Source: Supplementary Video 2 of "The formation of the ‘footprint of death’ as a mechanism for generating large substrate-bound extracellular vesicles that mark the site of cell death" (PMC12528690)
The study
The authors induce apoptosis in adherent cultured cells and use live 3D imaging and electron microscopy to follow how the cells change shape and what happens to their membrane where they sit on the substrate.

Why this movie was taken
To follow the process in 3D at high resolution in time. The methods indicate that the cells are mouse embryonic fibroblasts on a glass-bottom slide, treated with the BH3-mimetics ABT-737 (5 µM) and S63845 (10 µM) to trigger apoptosis. Lattice light sheet microscopy, one tilted 3D maximum-intensity view. Annexin A5-FITC (called blue, looks cyan) marks exposed phosphatidylserine; TO-PRO-3 (magenta) is a nucleic acid dye. Yellow is not explained in the caption; it is probably PKH26, the membrane dye listed in the methods. The methods give 2 min between volumes. The printed clock (h:min:s) runs from 0:00:00 to about 3:36:00; its zero relative to drug addition is not stated. Scale bar 20 µm.

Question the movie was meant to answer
As these cells go through apoptosis, where and when does annexin A5 signal appear, and how do the shape and arrangement of the labelled membrane change over time, if at all?

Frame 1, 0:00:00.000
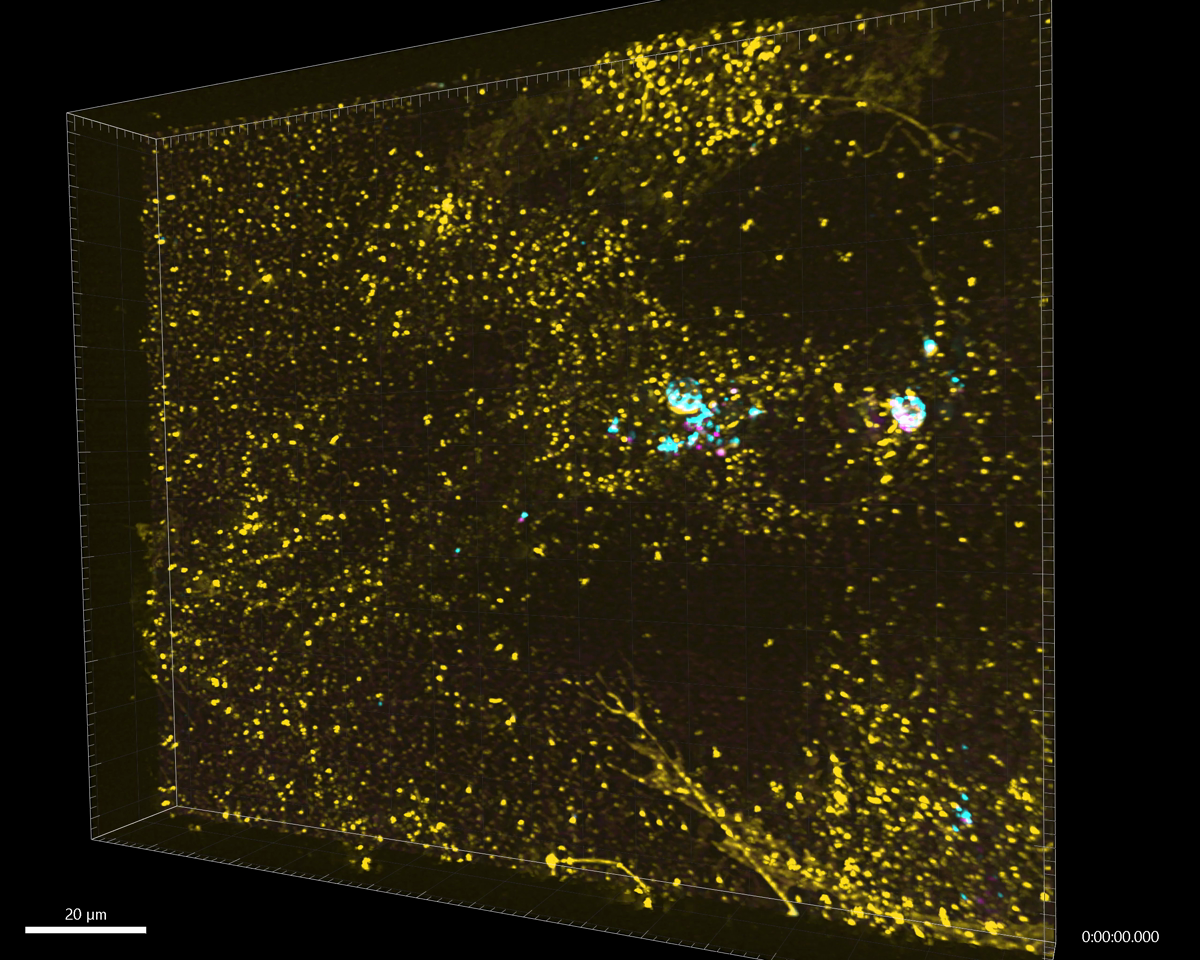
These mouse embryonic fibroblasts are mostly still alive and flattened on the glass, with phosphatidylserine hidden in the inner leaflet of the plasma membrane. In healthy cells, flippases keep it there. ABT-737 blocks BCL-2, BCL-XL and BCL-w, and S63845 blocks MCL-1, so BAX and BAK should be free to permeabilise mitochondria and trigger caspases. From other work, caspases then inactivate flippases and activate the scramblase Xkr8, exposing the lipid to annexin A5, while actomyosin contraction pulls the cell body in. The movie asks what happens to the adherent membrane as that occurs.

The presumed PKH26 signal sits mainly in hundreds of scattered puncta, probably endosomes and lysosomes that have taken up the dye, with only faint plasma membrane between them. The puncta therefore map broad, thin cell bodies whose borders are hard to trace; the sparse areas could be nuclei, thin lamellae or bare glass. One cell has a branched, tapering process, and fine strands run elsewhere, perhaps protrusions or retraction fibres.

Annexin A5 is confined to a few clusters and small specks. Two rounded bodies, about 6 µm across, and nearby fragments also carry TO-PRO-3, so they are probably apoptotic bodies or debris from cells that died earlier.

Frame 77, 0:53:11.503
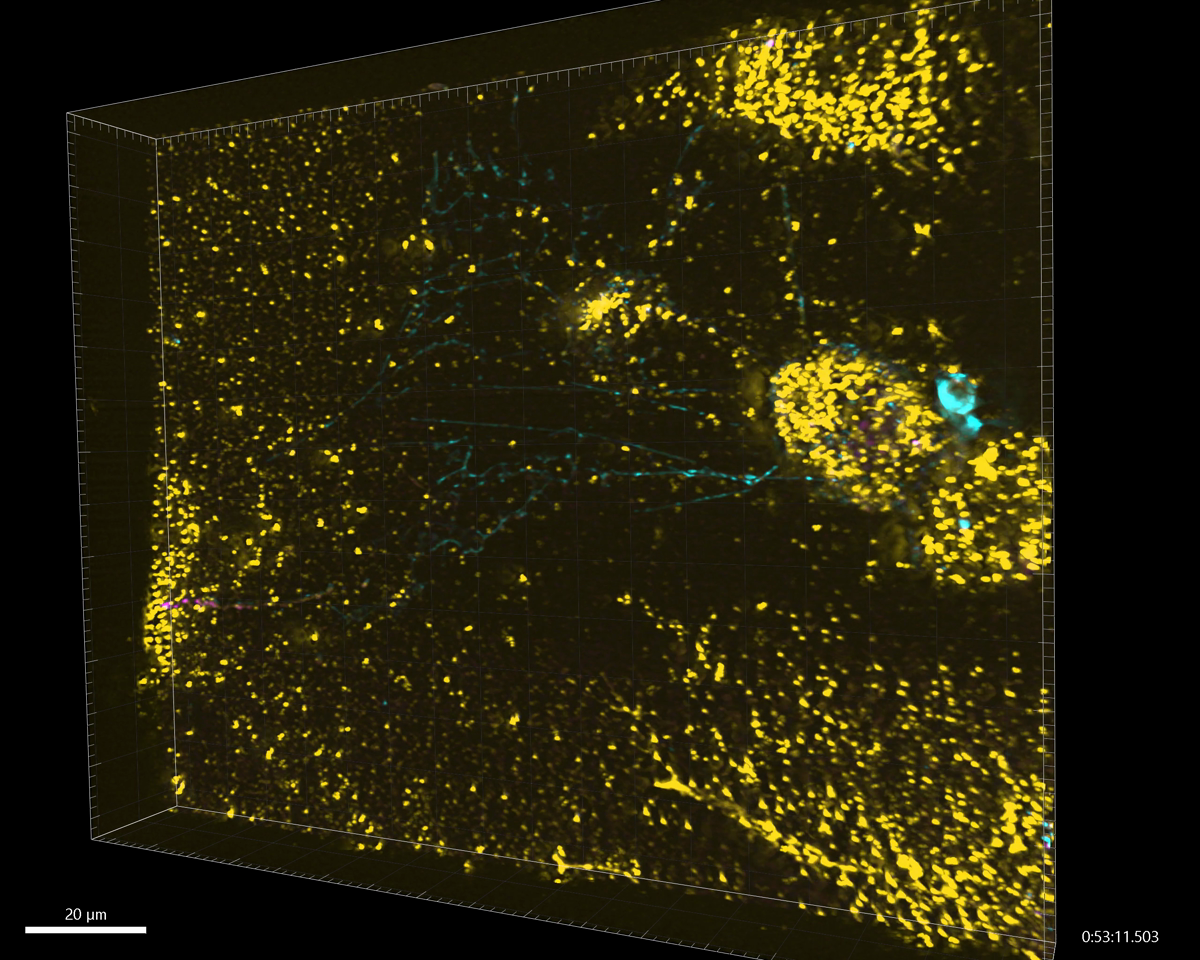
The central fibroblast is pulling itself off its spread area and leaving thin, phosphatidylserine-exposing membrane behind. Its puncta collapse inward within about two minutes, between 0:19 and 0:21, and the body then shortens into a compact oval by 0:53. In other cells, caspase-cleaved ROCK1 drives such forceful contraction (PMC8087448), so it is the probable cause here. The old annexin-positive debris largely travels with it, and one rounded piece stays against its rim, so it was probably stuck to this cell.

Annexin A5 appears on the fibres late, from about 0:48, nearly half an hour after contraction began. It marks fine, branching strands running tens of micrometres from the body, probably retraction fibres still anchored at former adhesions, while the body carries only a faint rim. Scrambling may start there, or annexin may simply become detectable there first. A cluster of puncta remains where the cell's tail had been.

Faint TO-PRO-3 inside the body is consistent with limited entry, known elsewhere through caspase-opened pannexin 1 (PMC7806264). The neighbour beside it also compacts but exposes no phosphatidylserine of its own, so whether it is dying or only moving is open. The lower cell stays spread.

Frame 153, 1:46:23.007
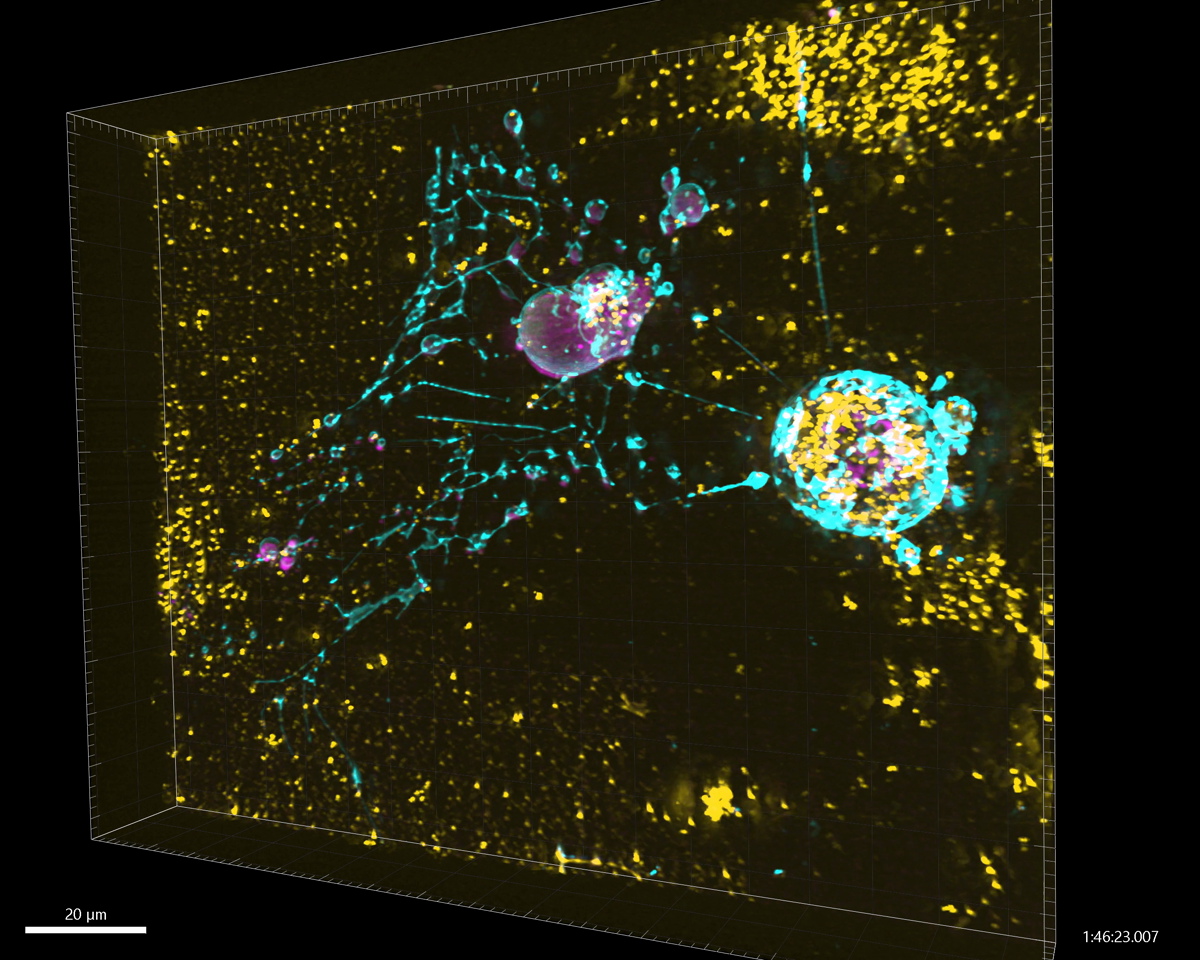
The central fibroblast has finished rounding and now exposes phosphatidylserine around its outline, while the membrane it left behind breaks up into vesicles. Annexin A5 strengthens on the body from about 1:02 to a thick rim by 1:19, after the fibres were already labelled, supporting the fibre-first order. Its TO-PRO-3 stays patchy.

The fibres brighten, bead and swell into small vesicles. One snaps free after about 1:09, curls up and becomes a single vesicle by about 1:30, as expected if a tube under tension recoils and its membrane rounds up; another ends in a bulb beside the body.

The puncta cluster I placed at the cell's tail now looks like a membrane-bound fragment: it gains annexin and a rounded outline by about 1:04, then from about 1:22 balloons on one side into a smooth sphere roughly 16 µm wide, filled with diffuse TO-PRO-3. Dye probably enters through leaky membrane and binds cytoplasmic RNA, with water influx driving the swelling.

The lower cell retracts abruptly between 1:24 and 1:26, leaving a strand that shrinks to a clump, still almost free of annexin: contraction again comes first. The compacted neighbour instead loosens into a thinner group of puncta without gaining annexin, favouring movement over death.

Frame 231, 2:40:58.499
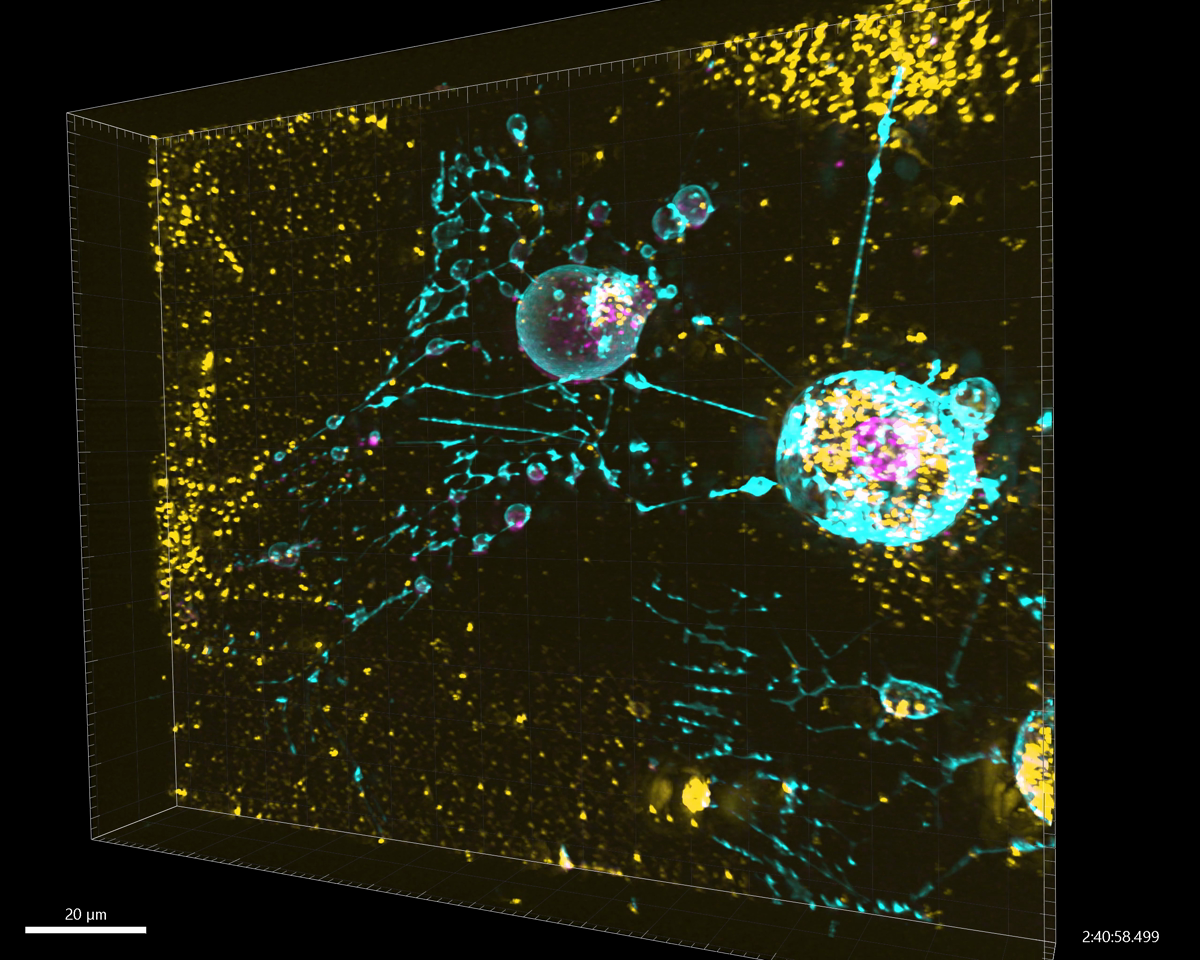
The lower fibroblast now exposes phosphatidylserine on the membrane it left behind, repeating the central cell's sequence. Its footprint, nearly free of annexin A5 after the retraction at 1:19-1:28, shows faint signal by 2:13 and clear rows of short strands and a branching network by 2:22. These fibres were probably anchored there all along and only became visible once scrambled. The lag is about 45-55 minutes, longer than in the central cell. A puncta-containing fragment gains an annexin rim, and a rounded, annexin-positive body, probably this cell's, enters view by 2:40.

The central cell swells slightly and smooths. Its TO-PRO-3 gathers into a brighter central patch, probably the nucleus, suggesting rising permeability without proving full rupture.

The ballooned fragment and several vesicles lose diffuse TO-PRO-3 while their annexin shells become clearer. Contents probably leak or RNA degrades; bleaching alone fits poorly with the brightening nucleus. Older fibres keep breaking up, some of them rounding into vesicles.

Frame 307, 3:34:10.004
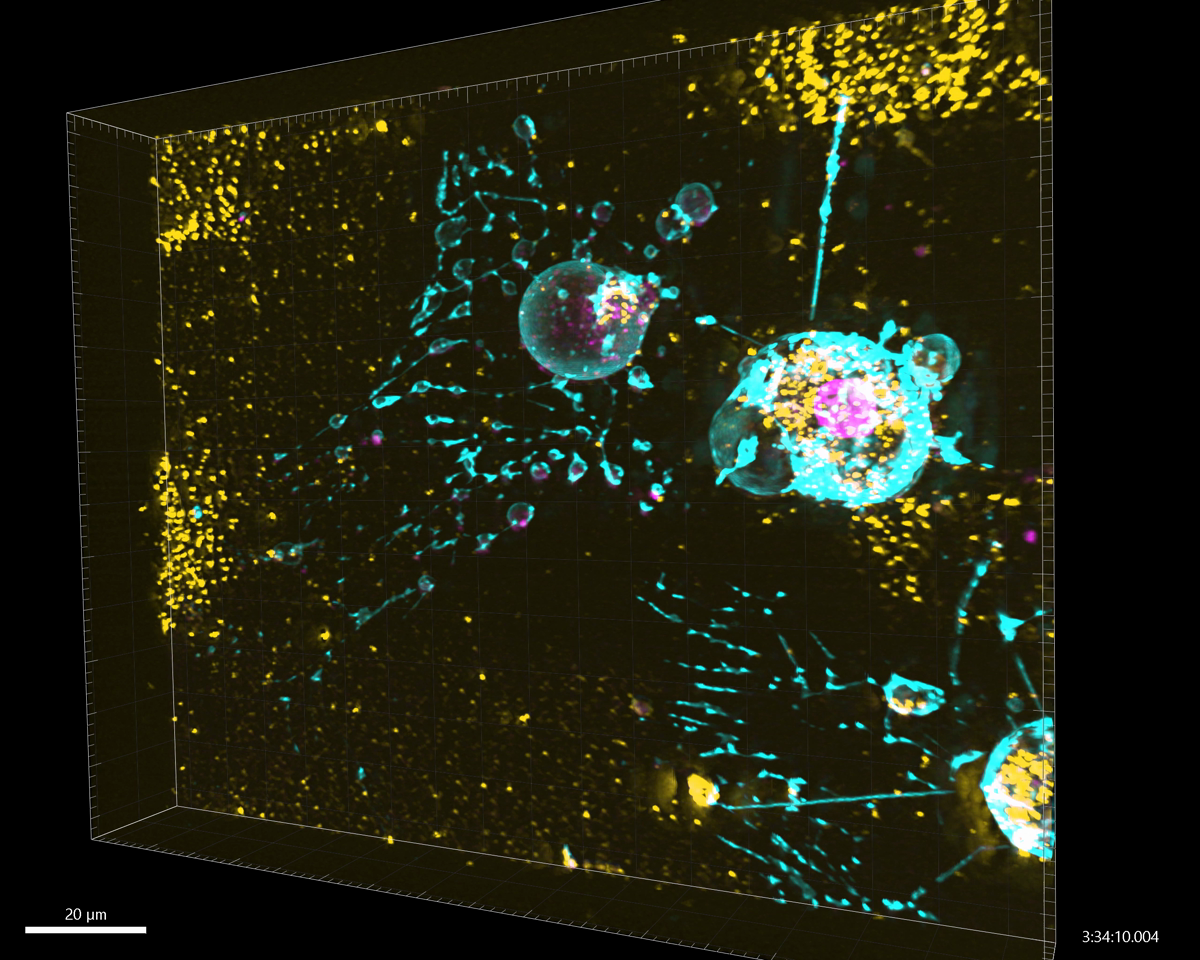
The central fibroblast is losing control of its volume while the membrane it left on the glass breaks up into beads and vesicles. From about 2:50 a clear blister grows on one side of the body, reaching roughly 15 µm across by 3:34. Its thin annexin A5 shell encloses few puncta, suggesting membrane lifted off a failing cortex by water influx. TO-PRO-3 sharpens over the presumed nucleus, supporting rising permeability and probably progression toward secondary necrosis, though no rupture is visible.

The thick fibre from the body to beside the ballooned fragment thins and breaks between 3:07 and 3:16, while a finer one next to it survives. A second fibre lets go of the footprint between about 3:24 and 3:28, and its bulb swings against the blister. Long strands in the older footprint break into beads and small vesicles mainly between 3:28 and 3:34, yet remain in place, so adhesion outlasts continuity with the cell.

The lower cell's footprint and body gain annexin A5, and its network breaks into shorter pieces; another long strand, faint before 3:00, brightens steadily and reaches close to a puncta-rich fragment by 3:34. The puncta-rich neighbour above stays spread and largely annexin-free, probably still alive.

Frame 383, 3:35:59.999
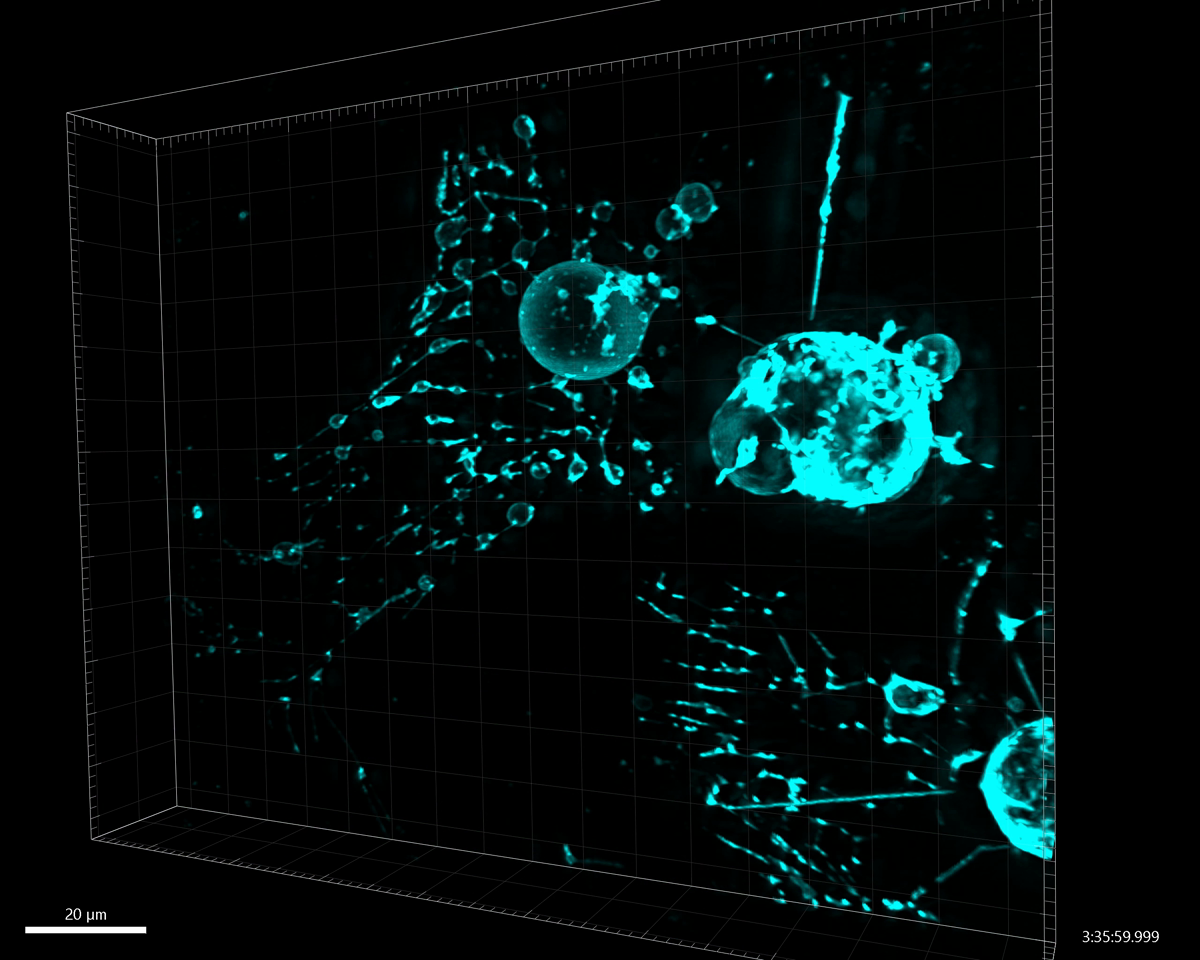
The dying fibroblasts cannot be followed through this last two-minute step: the clock runs on, but the volume shown at 3:34 is not replaced. It is then held while the presumed PKH26 and TO-PRO-3 are hidden in turn, so their disappearance is not dye loss.

With PKH26 hidden, the central cell's TO-PRO-3 forms one compact, round body about 11 µm across, supporting my reading of it as the nucleus. It is not visibly fragmented, and weaker signal beside it is probably cytoplasmic RNA.

Annexin A5 alone shows exposed phosphatidylserine on both retained bodies and abandoned membrane. The central body's label is clumped, with dim gaps; folded membrane may brighten the clumps, while the gaps could be weakly labelled membrane or a cap of the cell lying above the imaged volume. The blister and ballooned fragment have thinner, smoother shells, consistent with stretched membrane.

The older footprint is largely beads and vesicles, while the lower cell's later-labelled one still holds many short strands. This supports a sequence of contraction, phosphatidylserine exposure on the footprint, then vesiculation in place. The upper neighbour remains largely annexin-free, so exposure follows each cell's own death.

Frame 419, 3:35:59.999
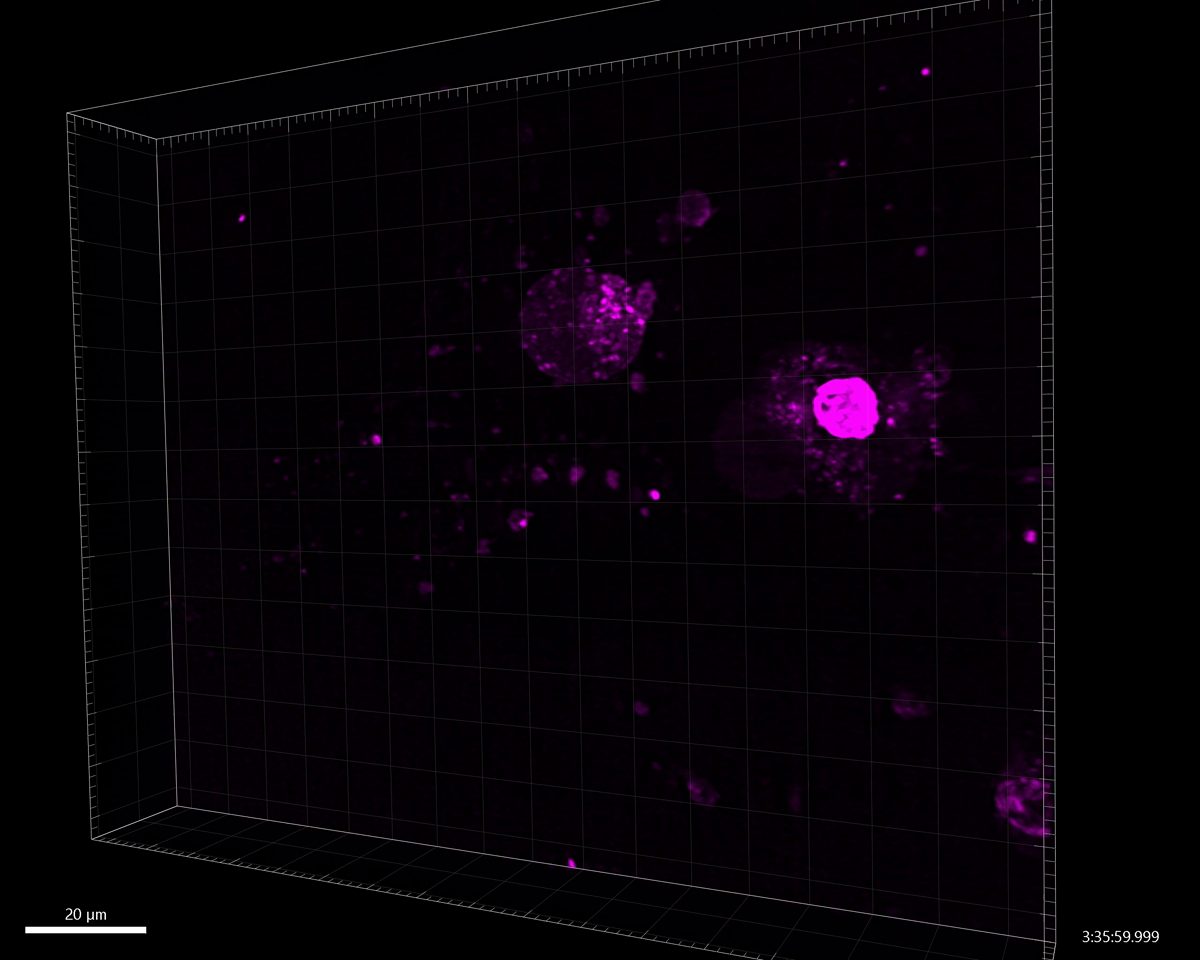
The cells do not change here: the clock is held and only TO-PRO-3 is now shown, separating nucleic acid from exposed phosphatidylserine. The central fibroblast keeps its intense signal in one compact nucleus with a few dark holes, probably condensed chromatin around regions that bind little dye. The nucleus stays in the retained body; no comparable body lies in the footprint.

The blister holds only a faint, even haze of dye, above the surrounding medium but without granules, supporting a watery, organelle-poor swelling whose contents may still be continuous with the cytoplasm. The ballooned fragment has weak diffuse signal and clustered granules but no nucleus. Several footprint vesicles hold dim TO-PRO-3, suggesting they enclose some cytoplasm and RNA, whereas most annexin-positive strands show little, as expected for thin membrane tubes.

The signal around the central nucleus is granular, so my reading of cytoplasmic RNA is uncertain; dye-binding organelles or PKH26 bleed-through could contribute. The lower body stains only weakly where visible, consistent with a less advanced death, though its nucleus may lie outside the view. The upper neighbour shows no stained nucleus, supporting an intact membrane.

